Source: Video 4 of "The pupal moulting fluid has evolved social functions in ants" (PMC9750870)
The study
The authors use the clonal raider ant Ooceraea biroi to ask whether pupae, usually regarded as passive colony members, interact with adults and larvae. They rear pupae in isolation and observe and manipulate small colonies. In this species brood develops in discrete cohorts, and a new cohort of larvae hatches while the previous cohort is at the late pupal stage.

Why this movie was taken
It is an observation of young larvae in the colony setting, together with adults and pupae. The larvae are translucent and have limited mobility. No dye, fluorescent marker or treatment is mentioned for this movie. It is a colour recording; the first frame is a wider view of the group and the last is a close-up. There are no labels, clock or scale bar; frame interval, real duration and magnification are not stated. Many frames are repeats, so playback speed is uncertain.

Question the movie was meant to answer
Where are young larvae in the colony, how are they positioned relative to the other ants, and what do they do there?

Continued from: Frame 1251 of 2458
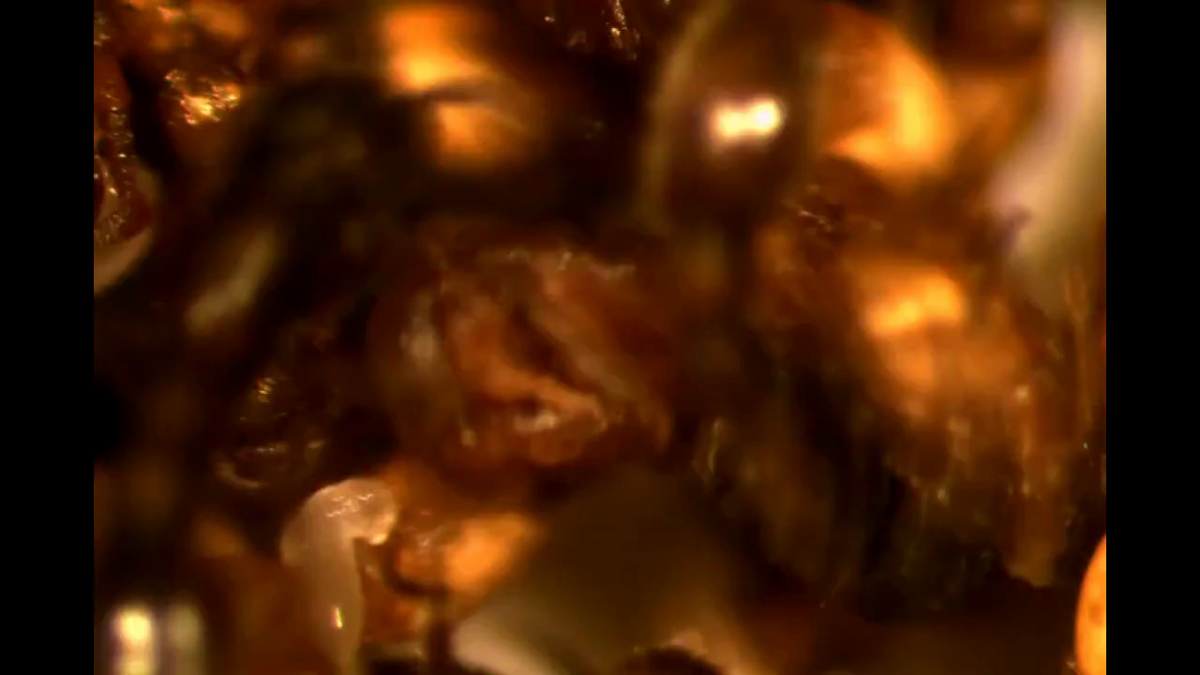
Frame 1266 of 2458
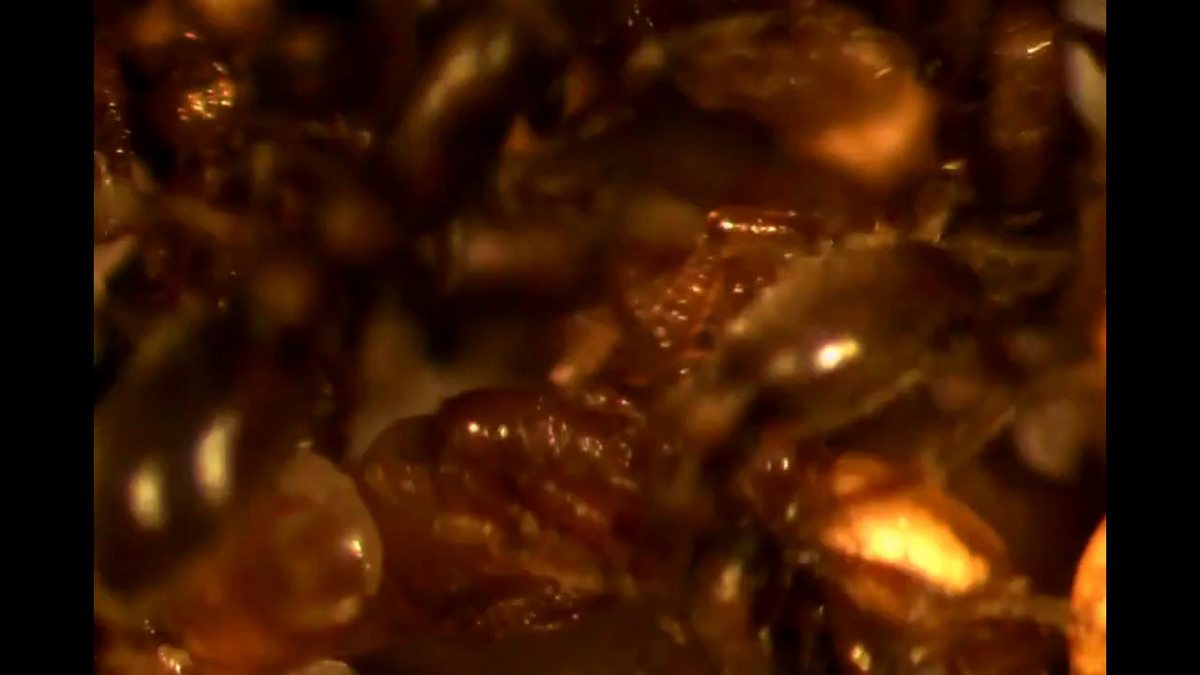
Workers are probably now rearranging the brood around the larva itself, so its choice of neighbours depends partly on them. The reddish pupa with folded appendages has dropped into the space beside the larva where the first pupa's gaster was exposed, and it rolls slightly as workers push through. This weakens my earlier claim that the larva's immediate site is spared.

The shift is abrupt, then the pile settles. A translucent body, most likely the same larva because it occupies nearly the same spot, first shows a rounded knob above a broad trunk. It then lies as a smooth arc over a rounded brown body, probably a pupal gaster, whose colour shows through or beside it. The larva may have curled onto this surface itself, or been pressed there by the pupa and by a worker whose gaster moves in alongside. The head is no longer distinct, so this is close contact rather than evidence of feeding.

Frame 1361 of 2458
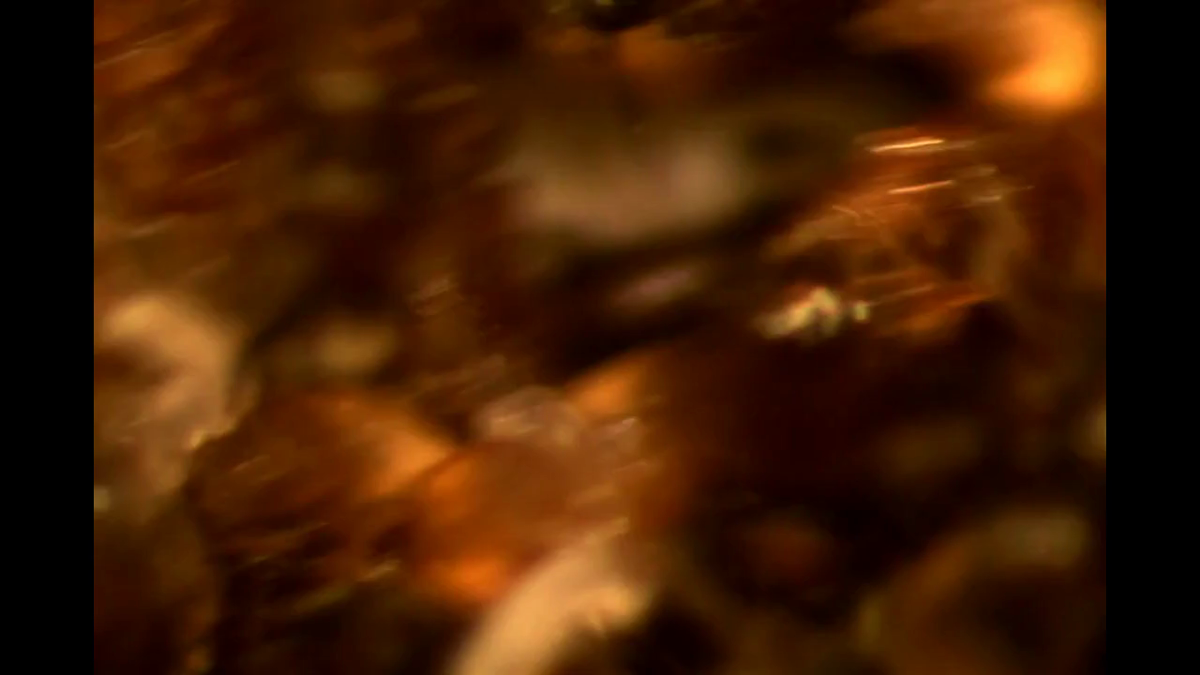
The larva keeps its anchorage through another change of neighbours, then bends the opposite way from before. The reddish pupa that had dropped in beside it is gone once the covering workers shift, probably moved by them. Its departure exposes a gaster with jointed appendages in the place the first pupa's gaster occupied, so that pupa had probably only been covered. The larva lifts from its arc over the brown body, then reappears clearly segmented, with its back toward this gaster and its rounded head curled over the round brown body toward the narrow space beyond. This shows that the earlier smooth arc was only part of the bend.

The hook then persists with little change while workers pass, and nothing visible presses on the head. Sustained contraction of the larva's body-wall muscles probably holds it, as would suit feeding at a pupal surface or in the crevice between bodies. Its earlier bends toward the first pupa were therefore not an exclusive attachment to that neighbour. However, the tip may not touch anything, and no swallowing is visible. The final displacement of larva and pupae together is a camera shift, not carriage.

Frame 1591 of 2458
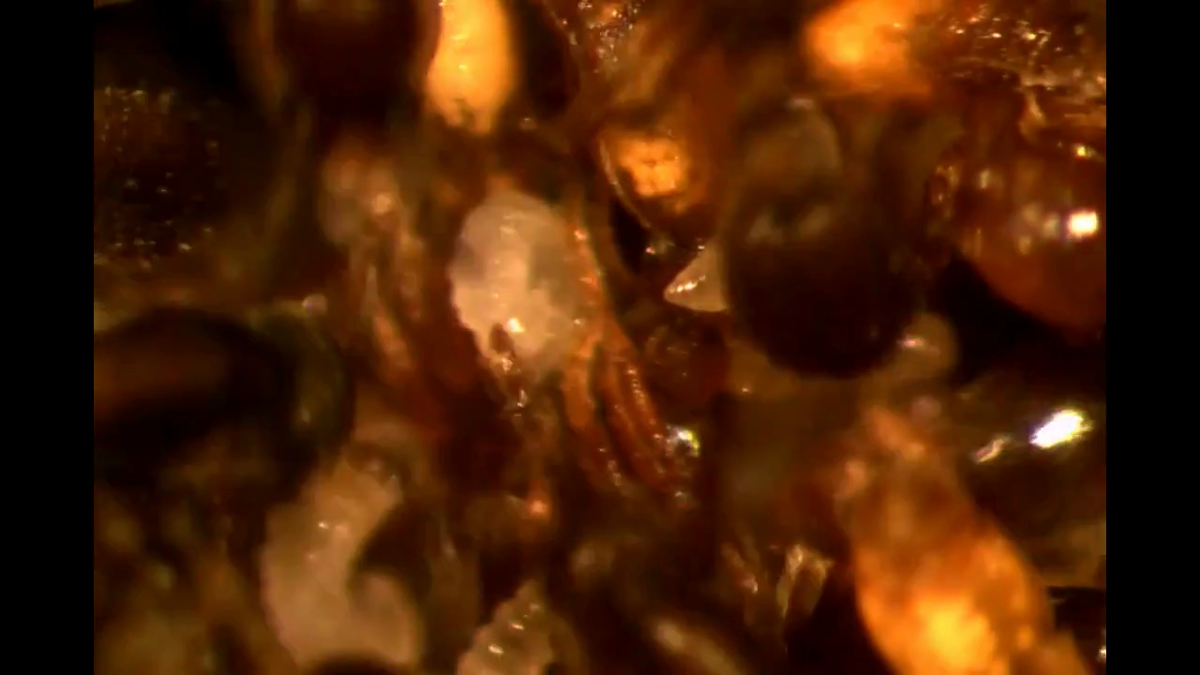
Several larvae, not just the one followed so far, now sit among pupae with bodies that flex while their positions hold. As the view slides along the pile, the followed larva still shows a rounded head above the round brown body, until workers cover it. Another pupa then occupies that site, so the larva's fate is unknown. A pale larva lying below it at the start is gone as a worker beside it moves, possibly carried or dragged off, though no grip is resolved.

Two larvae lie together below a pupa's ringed gaster tip. One stays C-shaped: its upper end curls down toward its sibling, at times against or over a pale granular patch, then lifts back toward a brown surface, probably another pupa. The patch could be fat body seen through pupal cuticle or a food fragment. The sibling is partly covered by a worker and reappears straightened, so the first larva's bending is probably muscular, while the sibling's change could be muscular or a worker's push.

The last surroundings are different, so these larvae cannot be matched to the pair. One is bent with an end against a pupal gaster until a worker covers most of it. Another rests on a pupa's folded appendages, where fluid could collect and the folds could give purchase, but no mouthparts or drinking are resolved.

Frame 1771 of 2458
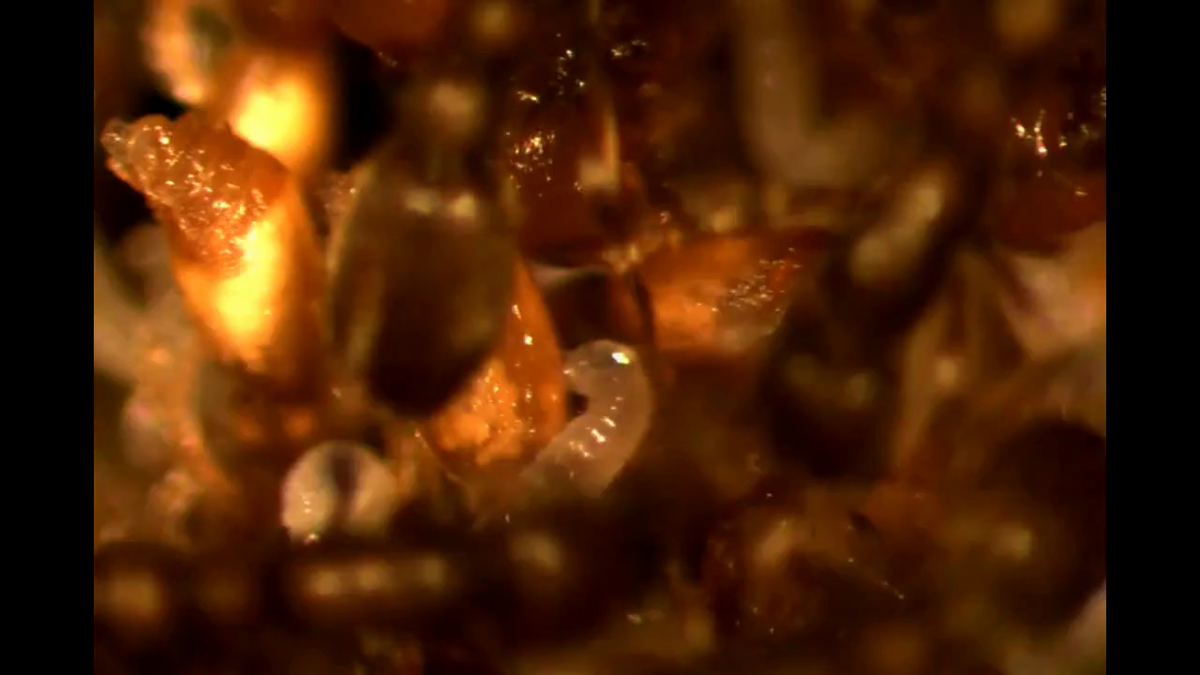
The larvae keep their places on the pupae, and one gives the clearest view yet of the hooked posture. When a worker draws off, this larva is seen lying around the lower end of a pupal gaster, with its rounded, probably head end bent against the flank. It holds that bend with nothing pressing on it, so sustained body-wall contraction is likely. A worker then crosses it, and the larva looks straighter or partly hidden without being dislodged.

The final view has shifted, but matching neighbours suggest the same group; if so, the larva is hooked again, its tip at or very near the gaster's edge. Mouth contact with fluid there is plausible, but swallowing is not resolved.

The larva on the folded appendages stays tightly curled. Another lies almost straight nearby, so hooking is not universal; a pupa and workers later partly cover that spot, where a larva is still visible, which argues against carriage. The pale, lobed material inside the pupal gasters is probably fat body seen through the cuticle.

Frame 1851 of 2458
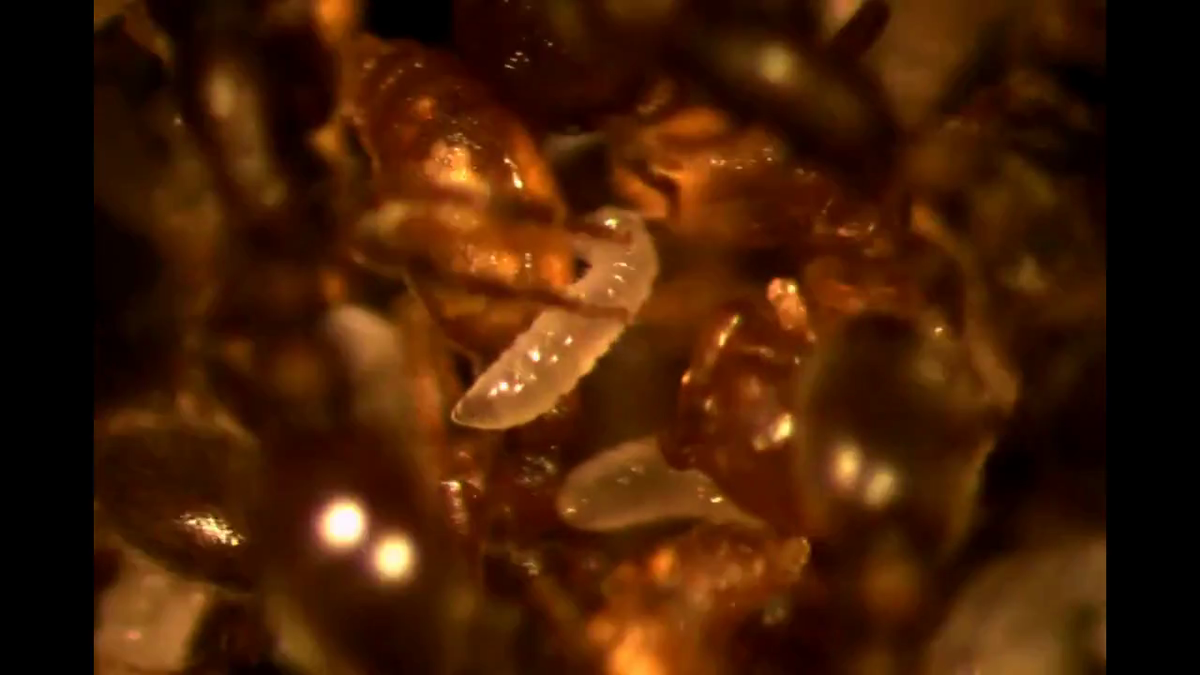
The larva bent against the pupal gaster keeps its place as workers cover and then uncover it, and its whole body is now on show. Its hooked, probably head end still meets or overlaps the pupa's flank, while its tapered rear lies exposed by the lower gaster with no obvious grip. Unlike the larva followed earlier, it may therefore be held by its front end, by a moist film or by support beneath. Return to the same hook after being hidden suggests a maintained posture, and head-end contact would suit feeding, but neither swallowing nor fluid uptake is visible.

At the close a worker's slender appendages cross both gaster and larva without dislodging them, possibly an antennal check or simply legs in passing.

Below, workers expose another larva whose narrower end is tucked against or under a reddish pupa with folded appendages. If that end is the head, access to pupae is shared by several larvae, though crowding could produce the same contact.

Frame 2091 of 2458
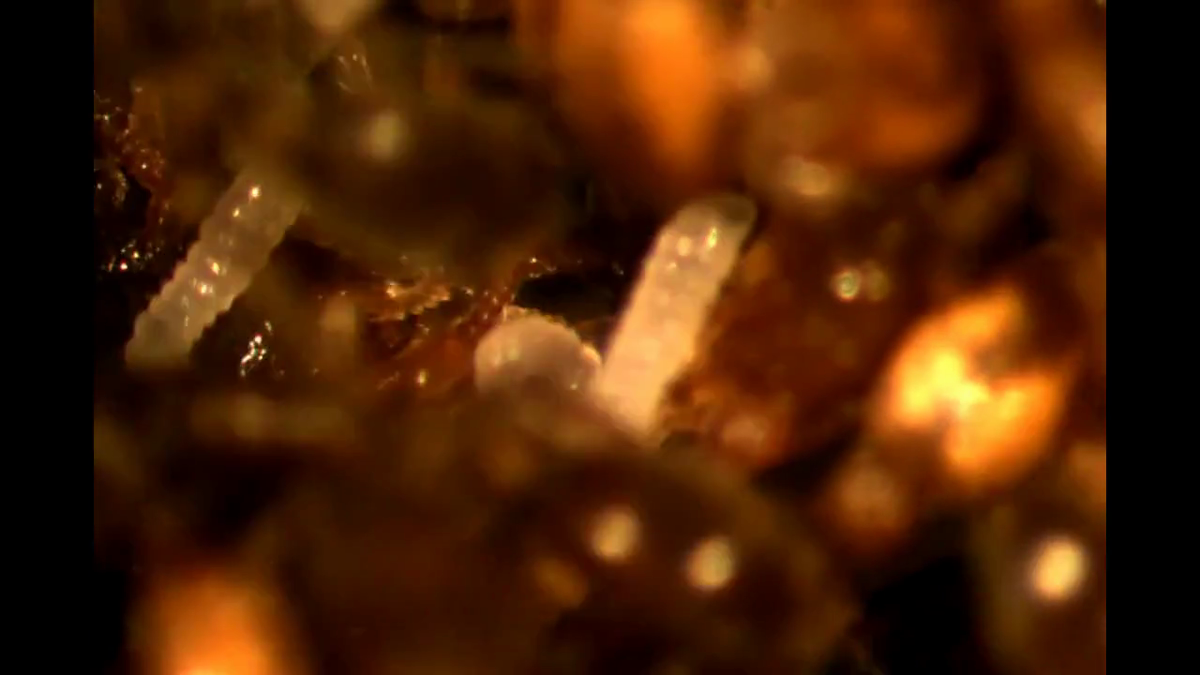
The hooked larva keeps its hold on the same pupal gaster while workers change much of what surrounds it. Workers cover its trunk, leaving only the curved front showing between two pupae, and it reappears with its probable head bent into the same flank. Meanwhile the reddish pupa and larva below are no longer visible there, and another pupa's gaster now lies against the hooked larva's rear. Remaining on one pupa through this turnover favours active holding or adhesion at the front, and would suit prolonged feeding, but swallowing is still not resolved.

A second larva then comes into view with one end against that newly arrived pupa and the other free, adding to the evidence that such contact is common.

The final view is of different brood. As workers withdraw, one larva stands nearly straight beside a brown body, probably a pupa, with a curled larva at its base. Another larva farther off looks straight only when workers cover its ends. When they are exposed, its upper end hooks over a pupa's jointed, folded appendages and its lower end turns in beside a glistening brown surface. Lying along a pupa with both ends bent inward would give it purchase and access to any surface fluid, but feeding is not visible.

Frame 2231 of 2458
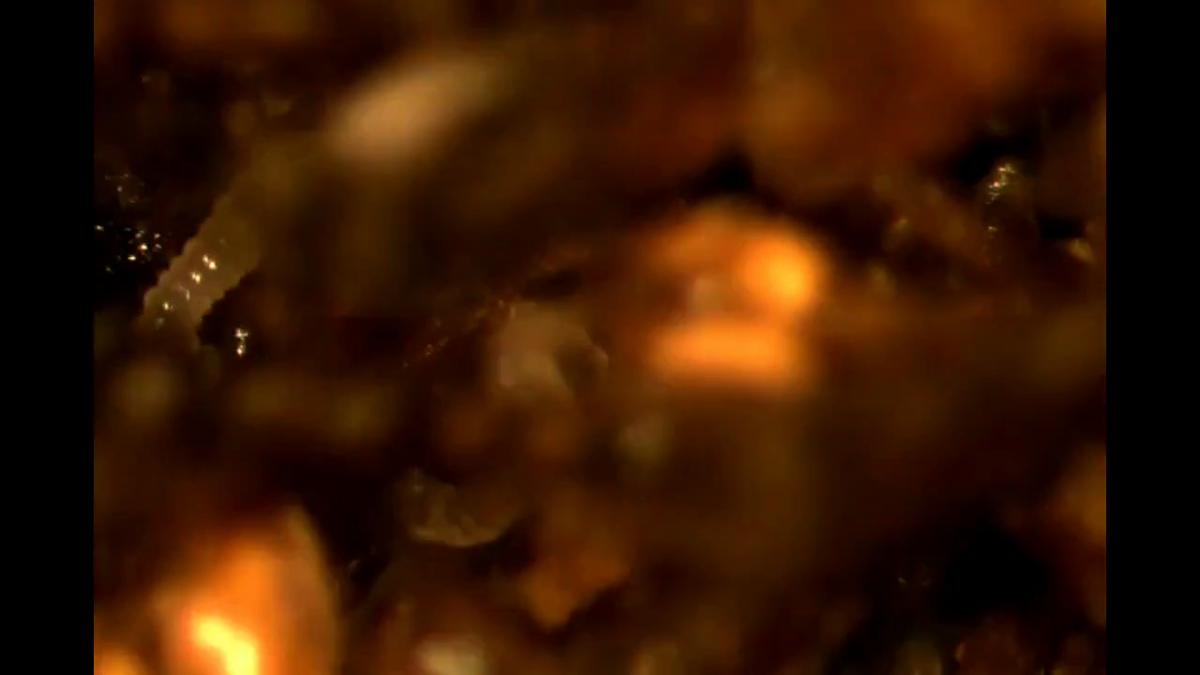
The larvae beside this pupa turn out to be a cluster of siblings sharing a base, so they may be anchored partly to one another or a common support. As workers withdraw, at least three bodies are seen radiating from one spot beside a pale lump of unknown identity. This corrects my "curled larva at its base": it stands up from there and folds its translucent tip back beside its straight sibling, not clearly onto a pupa. In the ant Pheidole rhea, early larvae lack anchor-shaped hairs but have a sticky cuticle that can hold them to nest walls (PMC3404993); stickiness could work here too, but it is not resolved.

The straight larva keeps its posture while workers cover it and a slender appendage crosses its trunk, so its tip remains close to brown bodies without visible feeding. The third larva emerges with its free end turned up. The more distant larva keeps its upper end hooked over the pupa's folded appendages and its lower end bent in, whenever these ends are uncovered. Its trunk never leaves the spot, so this is a maintained hold rather than a passing curl. Workers finally cover most of the cluster, but removal is not shown.

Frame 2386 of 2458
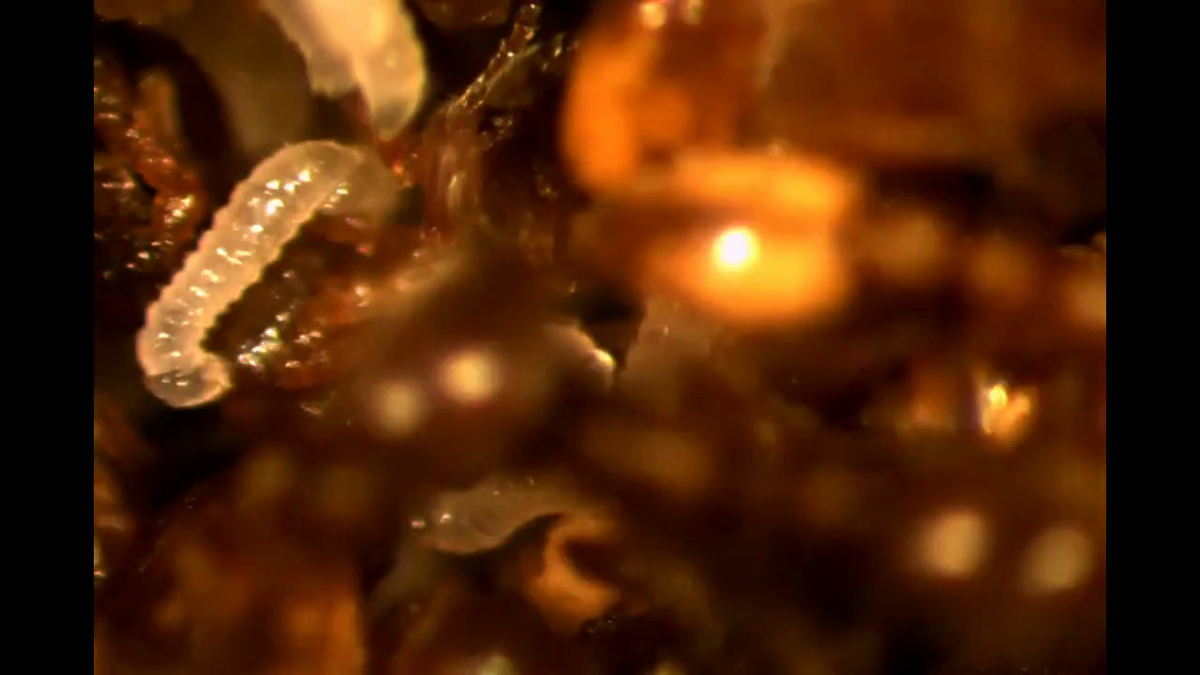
The sibling cluster holds its arrangement through another round of worker traffic. When workers draw off, the same three segmented larvae radiate from one base: one folded back on itself, one upright with its tip under a brown body, and one low with its free end turned up. Workers cover them again, but parts of the group reappear in place. This persistence favours a real hold on one another or on a common support. The pale lump at their base looks granular, so it could be a food fragment with their mouths converging on it, though which ends are heads is unclear.

The more distant larva is now fully exposed beside a glistening brown surface, probably a pupa, with both ends bent toward it. Its upper end stays hooked as workers come and go, and its lower end forms a small knob. Such a double bend suits clasping or feeding, but no mouthparts or fluid uptake are resolved. A paler, more opaque body, possibly another larva, has come into view above it.

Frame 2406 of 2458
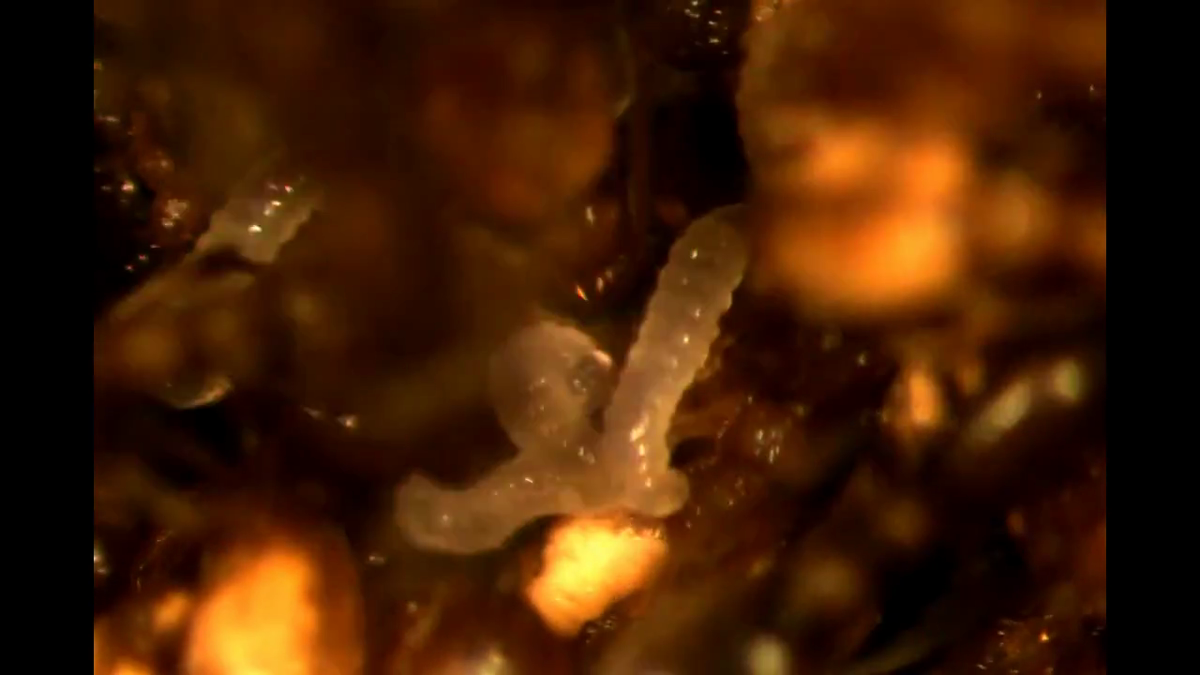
The sibling cluster sits through another worker visit without coming apart. One worker brings its head down toward the larvae and others pass across them, but when the workers part the same three bodies are still in place, so this was probably inspection or traffic rather than transport.

The clearer view refines my picture of three larvae radiating from one base. The low larva seems to lie across the foot of the upright one, with its free end still turned up and a small knob, probably its other end, emerging on the far side. That knob sits beside the pale lump rather than plainly on it, which weakens my suggestion that mouths converge there. The upright larva's tip is exposed as an overlying brown body slides aside, and it still meets or overlaps a brown edge, so contact with a pupa remains possible.

The distant larva keeps its upper hook until workers cover it; its trunk stays visible in place. No feeding is resolved.

